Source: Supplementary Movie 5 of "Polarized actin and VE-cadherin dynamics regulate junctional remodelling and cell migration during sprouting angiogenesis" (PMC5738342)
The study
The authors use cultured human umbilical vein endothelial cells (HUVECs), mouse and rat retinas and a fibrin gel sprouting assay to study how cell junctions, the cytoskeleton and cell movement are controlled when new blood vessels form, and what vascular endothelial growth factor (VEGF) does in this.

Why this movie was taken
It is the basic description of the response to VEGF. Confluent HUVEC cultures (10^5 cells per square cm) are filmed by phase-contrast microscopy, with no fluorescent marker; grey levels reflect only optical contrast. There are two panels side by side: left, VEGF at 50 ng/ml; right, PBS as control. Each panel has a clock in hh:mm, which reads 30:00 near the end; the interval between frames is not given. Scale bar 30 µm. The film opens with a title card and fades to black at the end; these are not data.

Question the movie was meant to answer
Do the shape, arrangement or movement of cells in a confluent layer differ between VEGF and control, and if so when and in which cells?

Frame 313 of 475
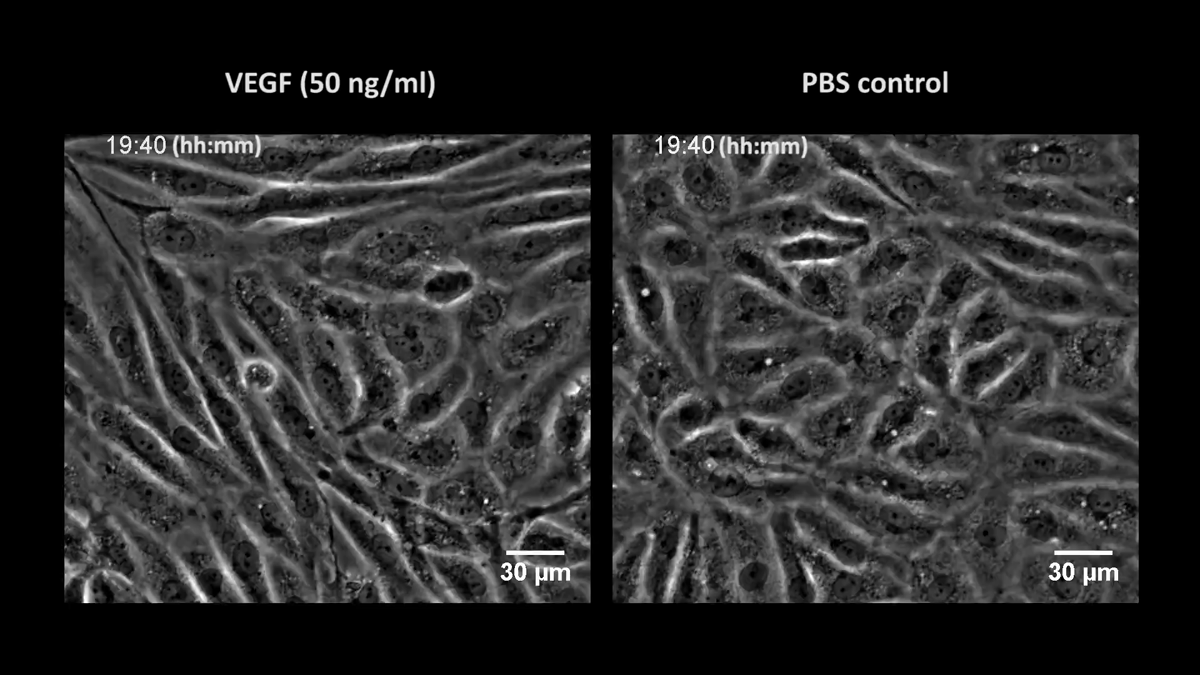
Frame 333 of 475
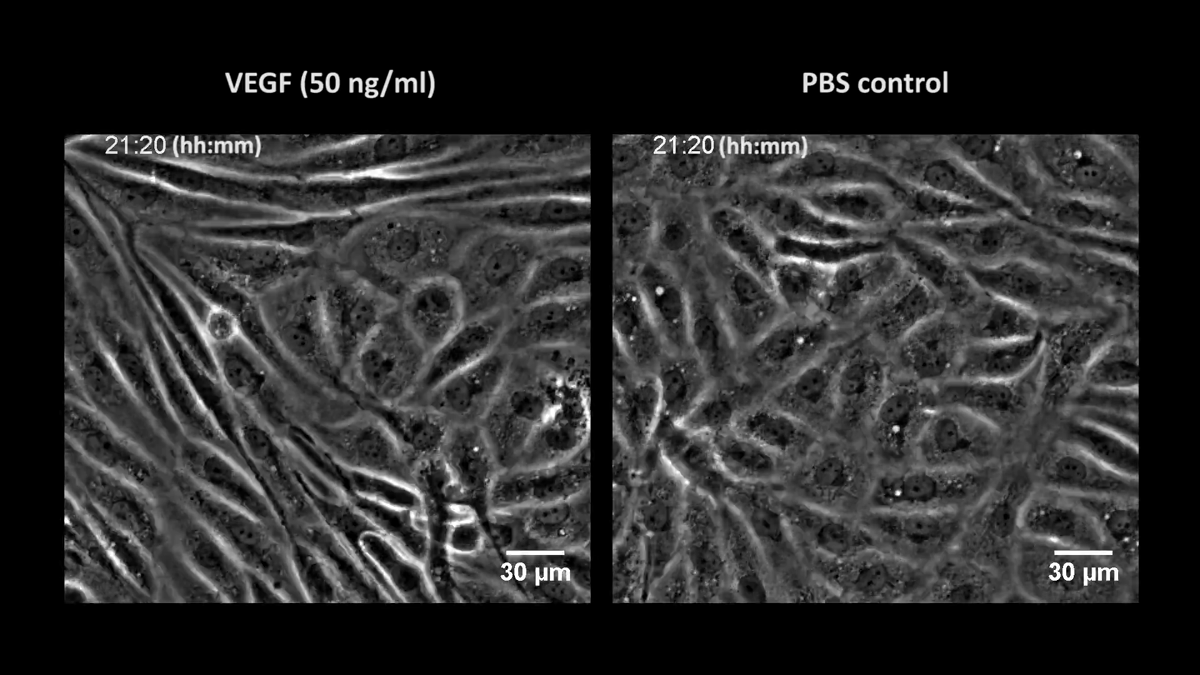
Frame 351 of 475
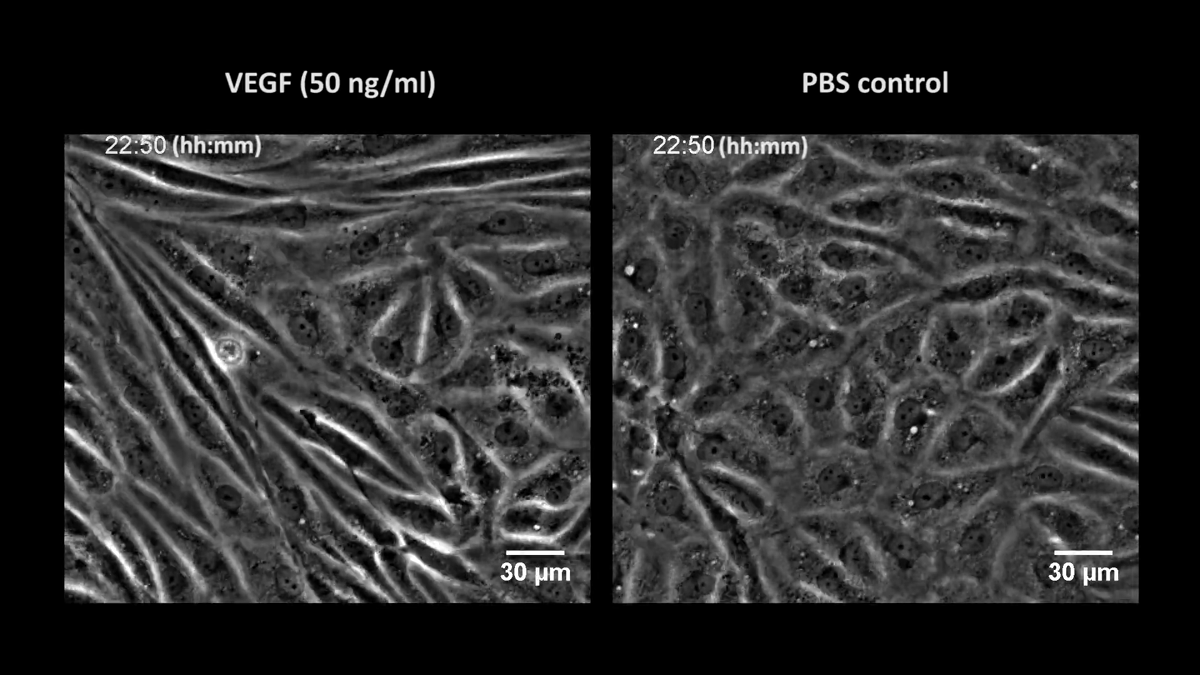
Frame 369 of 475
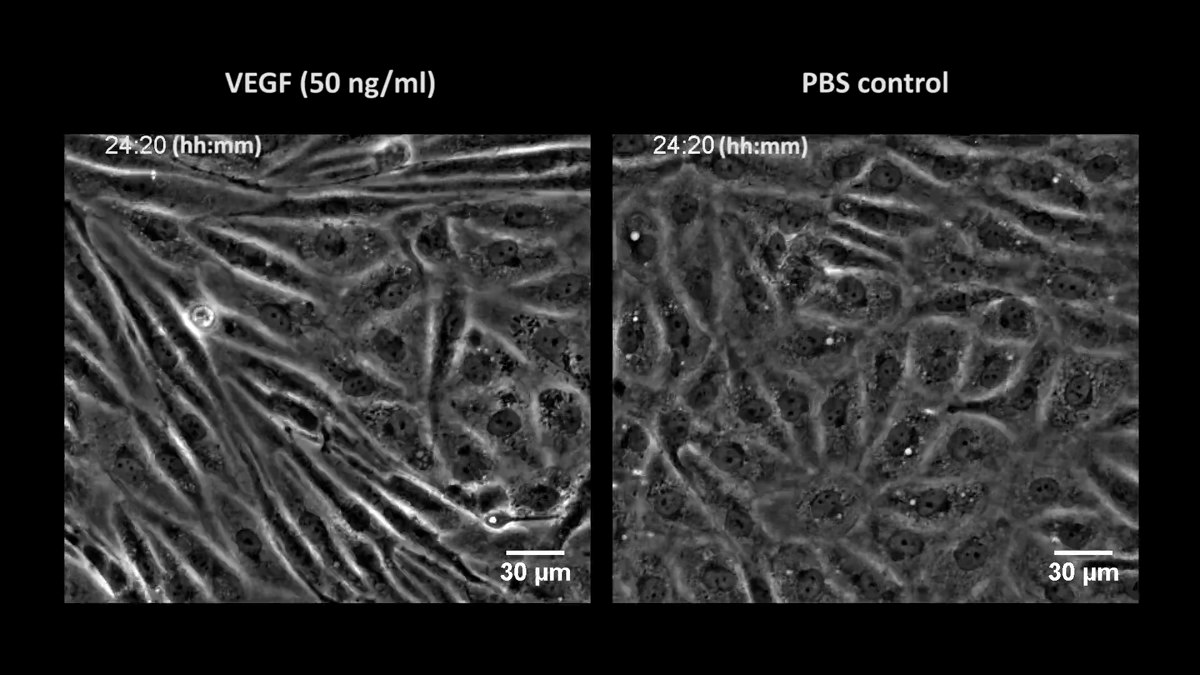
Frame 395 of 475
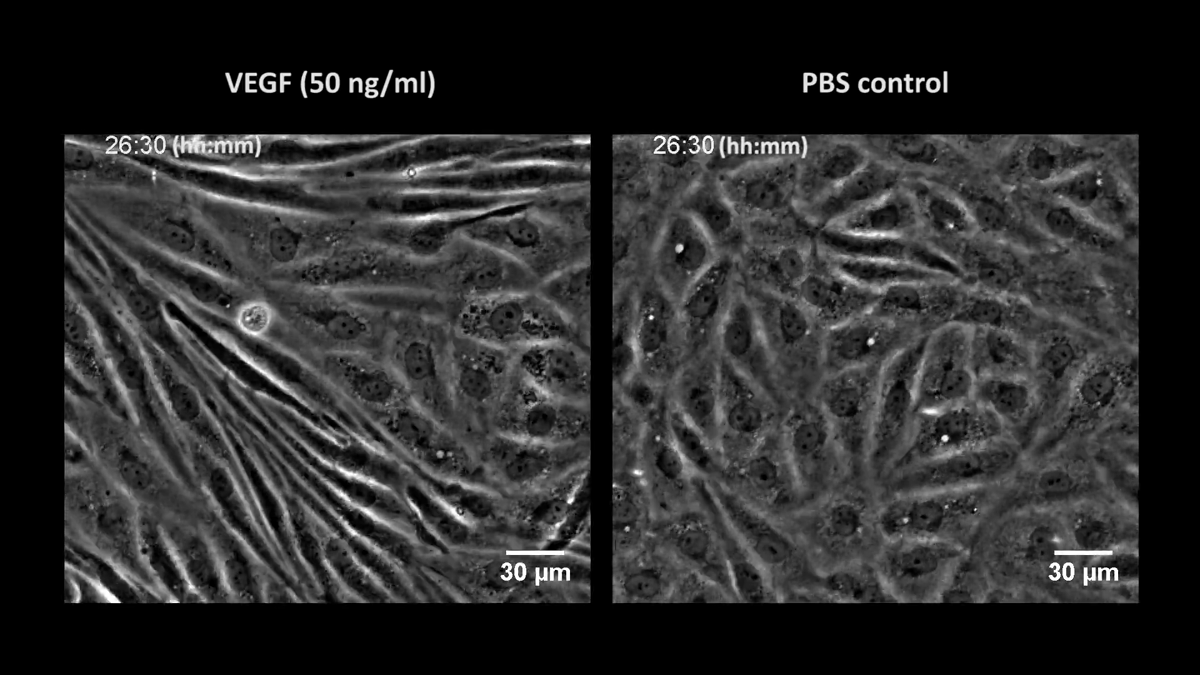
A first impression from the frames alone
Two-way traffic inside one aligned endothelial stream. Seen: parallel spindles share one axis, yet from about 20 h inner-edge cells drift toward the wedge apex (about 4-9 µm/h) while, until about 26:30, outer cells flow the other way (about 5-14 µm/h). Known: antiparallel endothelial streams occur on grooved substrates (PMC9120158). No groove is mentioned here, so neighbours may supply the axis. Inference: VEGF sets a shared axis and leaves front-rear polarity to local contacts, which limits the title card's 'directed migration' to an axis and not a heading.

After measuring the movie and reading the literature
Aligned endothelial cells slide past each other
In one filmed field of vessel-lining cells given VEGF, a band of parallel, stretched cells held nuclei travelling both ways along the same axis (10 one way, 7 the other, 3 nearly still, of 20 followed), grouped into lanes that slid past each other for hours.

What could not be tested comes first. The film has no polarity or junction marker, the control layer has almost no aligned area (12%), and two other movies gave no clear repeat. So the claim is about one band in one VEGF field.

In that band the two-way traffic is real. Of 20 nuclei that stayed in the aligned band, 10 moved away from the upper-left meeting point at more than 3 µm/h, 7 moved towards it, and 3 hardly moved; removing field drift changes none of these, and 18 of 20 moved mainly along the cell axis. Nuclei themselves travel, so growing tips cannot explain it. Headings are grouped across the stream: pairs within 25 µm were opposed in 6 of 31 cases, against about half with shuffled headings (P = 0.002), while pairs 45-60 µm apart were opposed in 11 of 13. Optical flow agrees: two lanes about 62 µm apart differ by 9 µm/h with the same sign in 10 of 10 hourly blocks. A result against tidy lanes is that by plain distance under 60 µm, fast pairs were opposed and alike equally often, 15 and 15.

The first reader's details need changing. The contrast predates 19 h; the cells furthest from the wedge can also run to the meeting point; outward traffic goes on to 28 h; the wedge edge reverses.

The best reading, inferred, is that elongated coupled cells share an axis without a heading and collect into temporary lanes. Swirling around the meeting point is a serious rival. That contacts set the heading, or that VEGF supplies the axis, is untested; an oblique elongated patch was present at 0 h.

Repetition is weak. In Movie 7 EGFP+VEGF, where the control recovered most injected lanes, no opposed pairs appear at 15-30 µm. Movie 6 is too coarse in time to count as a negative.

The paper's 'directed' means persistent (Fig. 4d). Its Supplementary Fig. 3a already shows elongated cells heading opposite ways, without their positions, and Fig. 10 says lateral junctions allow relative displacement of cells. The nearest paper, PMC9120158, reports antiparallel HUVEC streams on grooves and under flow. What is left as new is an unforced, narrower and shifting version in one field. Next: label nuclei and Golgi in replicate VEGF and PBS fields, at 5-10 min intervals.

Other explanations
1. Recirculation or swirl around the upper-left convergence point, as flat HUVEC layers swirl anyway: about 24%. For: out-of-band wedge cells also move to the apex and the wedge edge later reverses. Against: 18 of 20 band nuclei move mainly along the axis. One field cannot fully separate it from nematic streaming.
2. Hidden scratch or groove: about 3%. None seen; the axis fans and shifts with time.
3. Stage drift or flow artefact: about 1%. Counts are unchanged after drift subtraction.
4. Tips lengthening while nuclei stay put: about 2% as a general account. 17 of 20 band nuclei move at >3 µm/h, though 3 of 20 do nearly stay put.

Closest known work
PMC9120158 (opened), nearest: HUVEC monolayers form antiparallel streams along the cell axis, nematic not polar, needing intact junctions; on grooves, and on a flat surface under 2 Pa flow; the authors expect any orientation constraint to do it. There, streams are 100-150 µm wide and stable, and flat controls swirl. Left as new: a VEGF-treated flat layer without an imposed axis, narrower and shifting lanes; one field only.
PMC11923915 (opened): neural progenitors move back and forth along a shared axis on dishes; other cell type.
PMC11459176 (abstract only): model of friction, motility and nematic order.
Duclos 2018, 'Spontaneous shear flow in confined cellular nematics': seen only as a reference in PMC9120158.

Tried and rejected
Onset at 20 h (earlier). A fixed two-lane picture. + traffic ending at 26:30. VEGF specificity: PBS has 12% aligned area and its 94% opposed pairs come from one window. Absence in siNt: method nearly blind there. My earlier count of 'about 7 and 7' was by eye and mixed in wedge cells; replaced by a check. Failed runs: a check (no output), a check (crashed before its overlay). Not run: nuclear tracks in PBS or Movies 6-7.

